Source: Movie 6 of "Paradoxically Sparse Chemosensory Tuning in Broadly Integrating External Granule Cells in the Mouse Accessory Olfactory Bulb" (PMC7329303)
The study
The authors measure chemosensory tuning of mitral cells and interneurons in the mouse accessory olfactory bulb with 2-photon GCaMP6f imaging, and test how the calcium signal relates to spiking in external granule cells (EGCs) and mitral cells.

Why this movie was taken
It shows a Cort+ EGC (Cre-dependent GCaMP6f in Cort-T2A-Cre mice) in an acute adult brain slice, imaged during loose-seal cell-attached recording. In these experiments the glomerular layer was stimulated electrically (20 Hz, 10 s, 5 ms pulses); spontaneous and evoked spikes were recorded. No stimulus mark is visible in the supplied frames. Main panel: GCaMP6f ΔF/F (blue line) against time, 0-45 s. Black ticks below are presumably the recorded spikes (not labelled). Inset, top right: image of the recorded field, scale bar 10 µm; its red/blue colours are unexplained, probably fluorescence increase/decrease. Imaging was at 30 frames per second; playback is labelled 5X.

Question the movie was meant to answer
How does the GCaMP6f signal of this cell relate in time and size to its action potentials?

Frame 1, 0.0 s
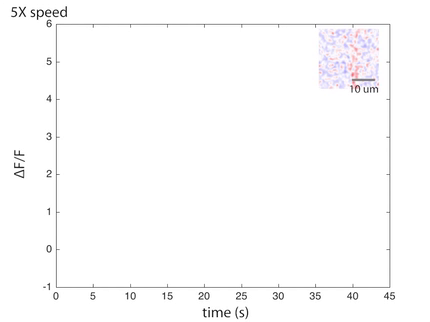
The cell under study is an external granule cell, an inhibitory interneuron lying among the mitral cells of the accessory olfactory bulb. From other work, vomeronasal axons excite mitral cells in the glomeruli. EGCs have spiny dendrites, no apparent axon and strong excitatory synaptic input, and are thought to form reciprocal dendrodendritic synapses with mitral cells, receiving glutamate and returning GABA (PMC6712203). Shocking the glomerular layer should therefore reach this cell mainly through mitral cells, although the slice may cut some of those connections.

GCaMP6f, switched on by Cre in Cort-expressing cells, reports cytosolic calcium. Spikes open voltage-gated calcium channels, but glutamate receptors and subthreshold depolarization can also admit calcium, so fluorescence alone does not prove firing. The loose-seal pipette detects spikes without breaking into the cell, leaving its indicator and calcium buffers in place. Pairing the two tests how many spikes a visible signal requires, and how far it lags and outlasts them.

At this moment the cell gives no evidence of a calcium response: neither trace nor spike ticks have been drawn, and the inset shows only scattered fluctuations. A faint strip of increase crosses the whole field without following any cell outline, so it is probably imaging noise. Whether the cell is silent or firing sparsely cannot yet be judged.

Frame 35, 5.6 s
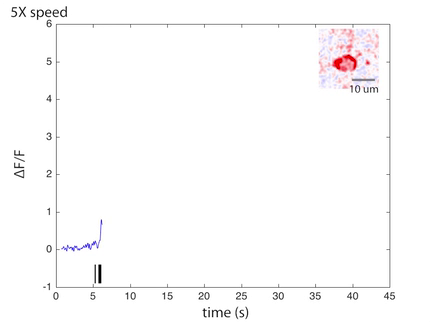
The external granule cell has gone from near-silence to burst firing, and calcium is rising in its soma. By the plot's clock, no spike ticks appear for about 5 s. An isolated mark near 5.2 s (one spike, or a few too close to resolve) leaves no clear transient: ΔF/F falls from about 0.2 to 0.1 after it. A tight cluster then begins near 5.7 s, and ΔF/F jumps from about 0.1 to 0.8 within a few tenths of a second. Closely spaced spikes probably admit calcium faster than the cell clears it, and GCaMP6f's cooperative calcium binding favours such summation.

The soma now stands out as a bright rim around a paler centre, as expected if GCaMP6f is largely excluded from the nucleus. Before the first tick, ΔF/F creeps from about 0.05 to 0.2 while a thin arc of increase appears on one side of the rim with a slight decrease just inside it. That pairing suggests the cell or focus shifted slightly, although synaptic or subthreshold calcium may add to the creep. Glomerular stimulation may have triggered the burst, but spontaneous firing remains possible.

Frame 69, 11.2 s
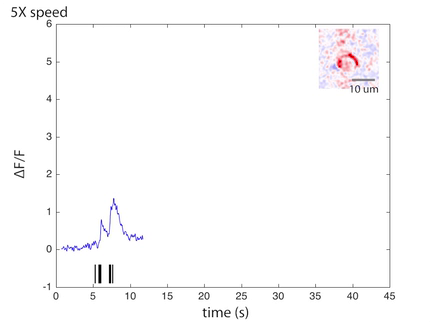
The granule cell fires a second short burst and then falls silent, and its calcium signal adds up across bursts before decaying. ΔF/F has fallen only to about 0.4 when a tight group of ticks begins near 7.1 s. It then climbs within tenths of a second, peaking near 1.35 just after a further tick at about 7.6 s. This second group looks no denser than the first, yet the rise is at least as large, so residual calcium and cooperative GCaMP6f binding probably boosted it; merged ticks prevent an exact spike count.

Thin processes attached to the soma, probably dendrites, also brighten during this burst, so calcium enters them too. They fade within about 0.7 s of the last tick, while somatic ΔF/F has dropped only from about 1.3 to 1.0, an early hint that they recover faster.

Without further spikes, the somatic signal halves in roughly a second, as pumps and exchangers probably clear calcium and the indicator unbinds it. From about 9.5 s the decline almost stalls, between 0.4 and 0.3. Slow clearance or subthreshold synaptic calcium could sustain this, but the soma's one-sided bright rim, with an opposing band of decrease, suggests slight cell movement contributes. The shoulder therefore is not evidence of continued firing.

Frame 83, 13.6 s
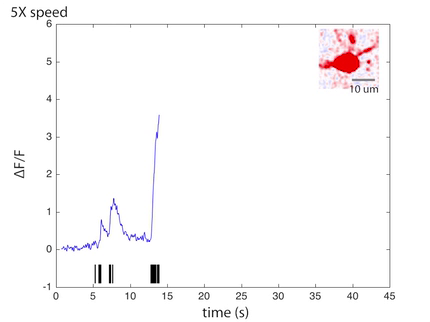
The external granule cell breaks about 5 s of silence with a much longer spike train, and calcium now accumulates far beyond either earlier burst. Ticks start near 12.8 s and merge into an almost solid block lasting about a second. ΔF/F climbs from about 0.25 to 3.1 within roughly 0.8 s, pauses around a short gap in the ticks, then reaches about 3.6 as firing resumes. The cell started this rise from less residual signal than before the second burst, so sustained spiking, rather than leftover calcium, probably explains most of its size.

The soma brightens first as a rim and then throughout, and attached processes, probably dendrites, light up with it. Spikes spreading into them or local synaptic input could admit calcium there. The filled centre may reflect display saturation or out-of-focus light rather than nuclear calcium. This train could be the response to glomerular stimulation, with the earlier bursts spontaneous, but without a stimulus mark that remains a guess.

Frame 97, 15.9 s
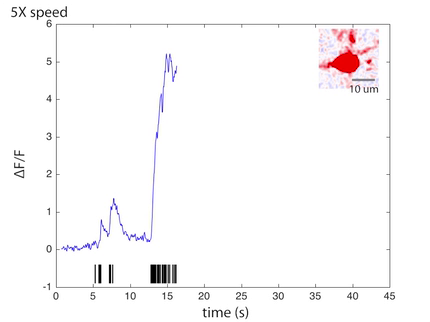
The granule cell keeps firing but less densely, and its calcium signal stops accumulating and settles into a high, fluctuating plateau. The initial block of ticks breaks into shorter groups with widening gaps after about 14 s, while ΔF/F rises to about 5.2 near 14.9 s and then varies between roughly 4.5 and 5.2. Calcium entry and clearance are probably now close to balance, so a large signal outlasts the fastest firing and cannot be read directly as instantaneous spike rate.

Dips near 14.3 and 15.7 s accompany gaps in the ticks, and renewed spikes lift the signal again. GCaMP6f is therefore not fully saturated, although partial saturation may compress the response. Other recordings show EGCs holding 20-30 Hz under steady current, slowing only at the strongest injections (PMC6712203), so fading synaptic drive is a plausible cause of the thinning; intrinsic adaptation remains possible, and this recording cannot separate them.

Two thin processes leaving the soma lose roughly 40% of their signal as firing thins, while somatic ΔF/F ends only slightly below its peak. They stay visible, as expected if thin compartments clear calcium quickly and so follow the current spike rate more closely, though weaker local input would look the same.

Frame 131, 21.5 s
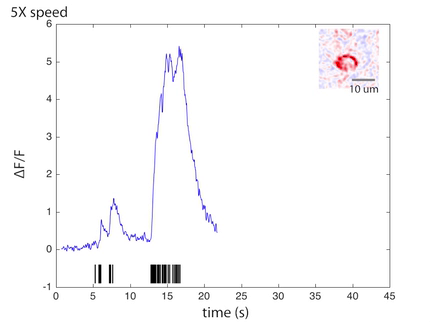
The granule cell fires one last run of spikes and stops, and its calcium signal then drains away in silence. Less densely packed ticks from about 15.6 to 16.8 s lift ΔF/F from 4.5 to its highest value, about 5.4, so the peak comes with slower firing than the steep rise did. Once they end, it falls to half in roughly 1.4 s and reaches about 0.5 by 21.7 s, with a slowing tail. The tail thus outlasts firing by about 5 s, probably because pumps and exchangers must clear a large load and GCaMP6f adds its own unbinding time.

The attached processes brighten a little with this last run, then lose half their signal within about 0.5-1 s of the last spikes, well before the soma. That fits faster clearance in thin compartments, where a high surface-to-volume ratio speeds calcium decay in models of other neurons (PMC2034355). The soma then returns to a perinuclear rim, so its filled centre was probably display saturation or out-of-focus light.

Firing lasted about 4 s, so if a 10 s stimulus evoked it, spiking did not span the whole stimulus.

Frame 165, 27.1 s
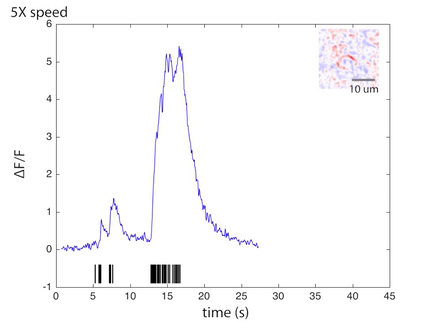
The granule cell stays silent and clears most of its remaining calcium load, coming close to its resting level. No new ticks appear after about 16.8 s, while ΔF/F slides from roughly 0.5 to 0.13 by 27.3 s on the plot's clock. The signal therefore outlasts firing by about 10 s. This late phase takes about 2.5 s to halve, against about 1.4 s just after the train. Slow calcium return from mitochondria or endoplasmic reticulum, or slow release from buffers, probably feeds it, though focus drift could also contribute at such small amplitudes.

The somatic rim fades to a faint, one-sided arc, and bands of decrease reappear just inside it and along the opposite edge, as if the cell or focus had shifted slightly; nothing suggests renewed calcium entry beyond noise. The signal now falls through 0.3 without pausing, whereas after the second burst it hung near that level with a half-time of about 8 s. That shoulder was therefore neither this cell's ordinary clearance after a large load nor a lasting baseline shift; weak input or temporary movement remain possible.

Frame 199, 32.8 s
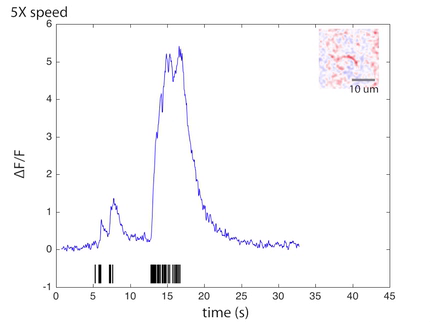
The granule cell stays silent, and its calcium signal has levelled off just above where it started. No ticks have appeared for about 16 s, and ΔF/F wavers around 0.13 without a trend, against about 0.04 in the first few seconds.

The small remaining offset could be calcium still leaking from mitochondria or other stores. However, it holds steady for some 6 s, and the somatic signal persists as a one-sided arc with a decrease just inside it rather than an even perinuclear rim. A slight shift of the cell or focus therefore probably explains much of it; similar paired changes accompanied the creep before the first spikes.

With no spikes, no transient resembling the earlier bursts appears, which supports reading those large rises as linked to firing. The fluctuations, up to about 0.1 either way, could still hide a single spike's calcium, as they may have near 5.2 s. Whether the silence reflects lost excitatory drive or lingering hyperpolarization after the train cannot be told here.

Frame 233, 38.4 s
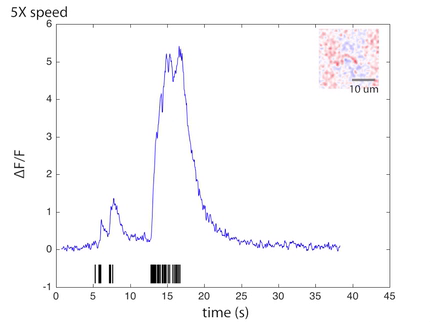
The granule cell remains silent and its calcium is now almost indistinguishable from the level before its first spike. No ticks have appeared for over 21 s. ΔF/F drops slightly near 33 s, from about 0.13 to 0.08, then stays flat. A level signal followed by a small drop looks less like calcium trickling out of mitochondria or other stores, which should give a smooth decline, than like a small change in position or focus, though the difference is close to the noise.

An arc persists along one side of the soma, stronger in some moments than others, with a decrease just inside it, even as the averaged signal nears zero. That favours a slight displacement of the cell or focus over residual cytosolic calcium, which should outline the whole perinuclear rim. The near-complete recovery, with no large transient during the silence, suggests that the long train left no lasting calcium overload.

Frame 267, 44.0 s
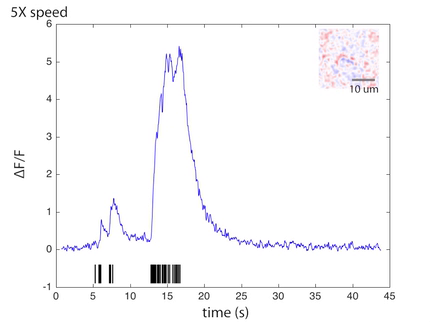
The granule cell stays silent to near the end of the record, with its calcium at its pre-spike level within the noise. No ticks have appeared for about 27 s, and ΔF/F hovers around 0.05. A wobble to about 0.2 near 40 s has no tick and is no larger than earlier fluctuations, so it is not evidence of calcium entry. The somatic arc is faint and patchy from moment to moment, but its increase and the decrease just inside it keep their places, as a slight lasting displacement would give.

Across the recording, every large rise accompanied clustered spikes. Calcium rose within tenths of a second and grew from 0.8-1.35 for short bursts to 5.4 for the 4 s train, but cleared over many seconds. GCaMP6f in this cell therefore reports recent accumulated firing better than instantaneous rate, and may miss isolated spikes like the one near 5.2 s. A flat trace therefore cannot by itself rule out sparse spikes or weak synaptic input.

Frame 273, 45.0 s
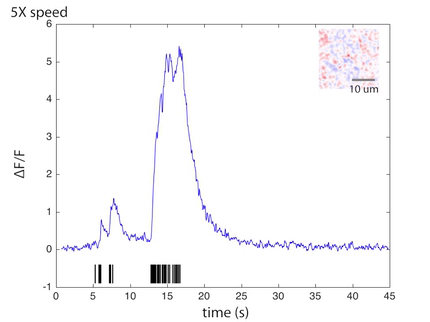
The granule cell does not visibly change in the last second of the record: it stays silent, now for about 28 s, and its calcium stays at resting level within the noise, with ΔF/F around 0.05.

The arc along the soma flickers, briefly gives way to a small patch of increase, and is hard to see at 45 s, all without a tick or a matching rise in the averaged signal. The flicker is probably noise, because strips of noise sweep across the field and stand out where they cross the cell's bright edge. On average the arc and its inner band of decrease are still there, so a slight displacement remains the better explanation for them. A brief, local synaptic calcium signal is possible but cannot be separated from this flicker. The cell therefore ends at rest, with no sign of another burst or of lasting calcium elevation after the long train.

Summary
The external granule cell is an inhibitory interneuron, thought to be excited by mitral cells and to return GABA to them. Here its spikes and GCaMP6f signal are recorded together. The cell is nearly silent for 5 s. An isolated tick near 5.2 s leaves no clear transient, but short bursts near 5.7 s and at 7.1-7.6 s raise ΔF/F to about 0.8 and 1.35, the second building on calcium left by the first. After 5 s without spikes, a train from about 12.7 to 16.8 s drives it to about 5.4. Soma and attached processes brighten together in the second burst and the train, probably because repeated spikes admit calcium faster than the cell clears it. Firing thins after 14 s and calcium holds a fluctuating plateau. When spikes stop, the signal halves in about 1.4 s, the processes fading before the soma, then drains over roughly 10 s. The cell stays silent to 45 s, its calcium back near baseline; a faint arc left on one side of the soma probably reflects slight displacement. Whether the stimulus evoked any of this firing cannot be told.

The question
The movie answers this partly. On timing, calcium rises within tenths of a second of clustered spikes and long outlasts them: the 13.6 s frame shows the steep rise with dense ticks, while at 21.5 s ΔF/F is still about 0.5 nearly 5 s after the last tick. On size, longer firing gives larger signals, 0.8-1.35 for bursts against 5.4 for the train. The signal tracks recent accumulated spiking, not instantaneous rate: its peak comes during the sparser last run. The 38.4 and 45.0 s frames show no large transient without spikes. Merged ticks prevent a spike count, so signal per spike and linearity remain unknown. One cell and one isolated tick cannot set a detection threshold; in the study's companion movie of a mitral cell, isolated ticks do accompany transients of about 0.1-0.2.

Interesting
First, from about 9.5 to 12.7 s ΔF/F lingers between 0.4 and 0.25 without spikes, with a half-time near 8 s, yet later falls through that level with one near 2.5 s. Subthreshold synaptic calcium could prime the long train, but a band of decrease beside the soma points to movement as well. Confidence is low; whole-cell recording with imaging, then glutamate-receptor block, would test it.

Second, the processes lose half their signal 0.5-1 s after the last spikes of the train, against 1.4 s for the soma, and they fade first after the second burst too. They also dim by roughly 40% as firing thins. Calcium-dependent GABA release from dendrites might therefore follow spiking more closely and end sooner than somatic imaging suggests. The order is fairly sure, the cause is not: faster clearance, weaker local input or a focus change could contribute. Fast line scans of dendrite and soma, normalized to their peaks, would test it.

Third, the cell fires in separated bouts, and its long train thins and stops. EGCs given steady current elsewhere sustain 20-30 Hz (PMC6712203), and many accessory bulb mitral cells burst slowly for several seconds at a time (PMC7244196), so grouped mitral cell input is a plausible cause, though intrinsic currents could also set the pattern. Steady current injection with synaptic blockers, compared with simultaneous mitral cell recording, would separate them.

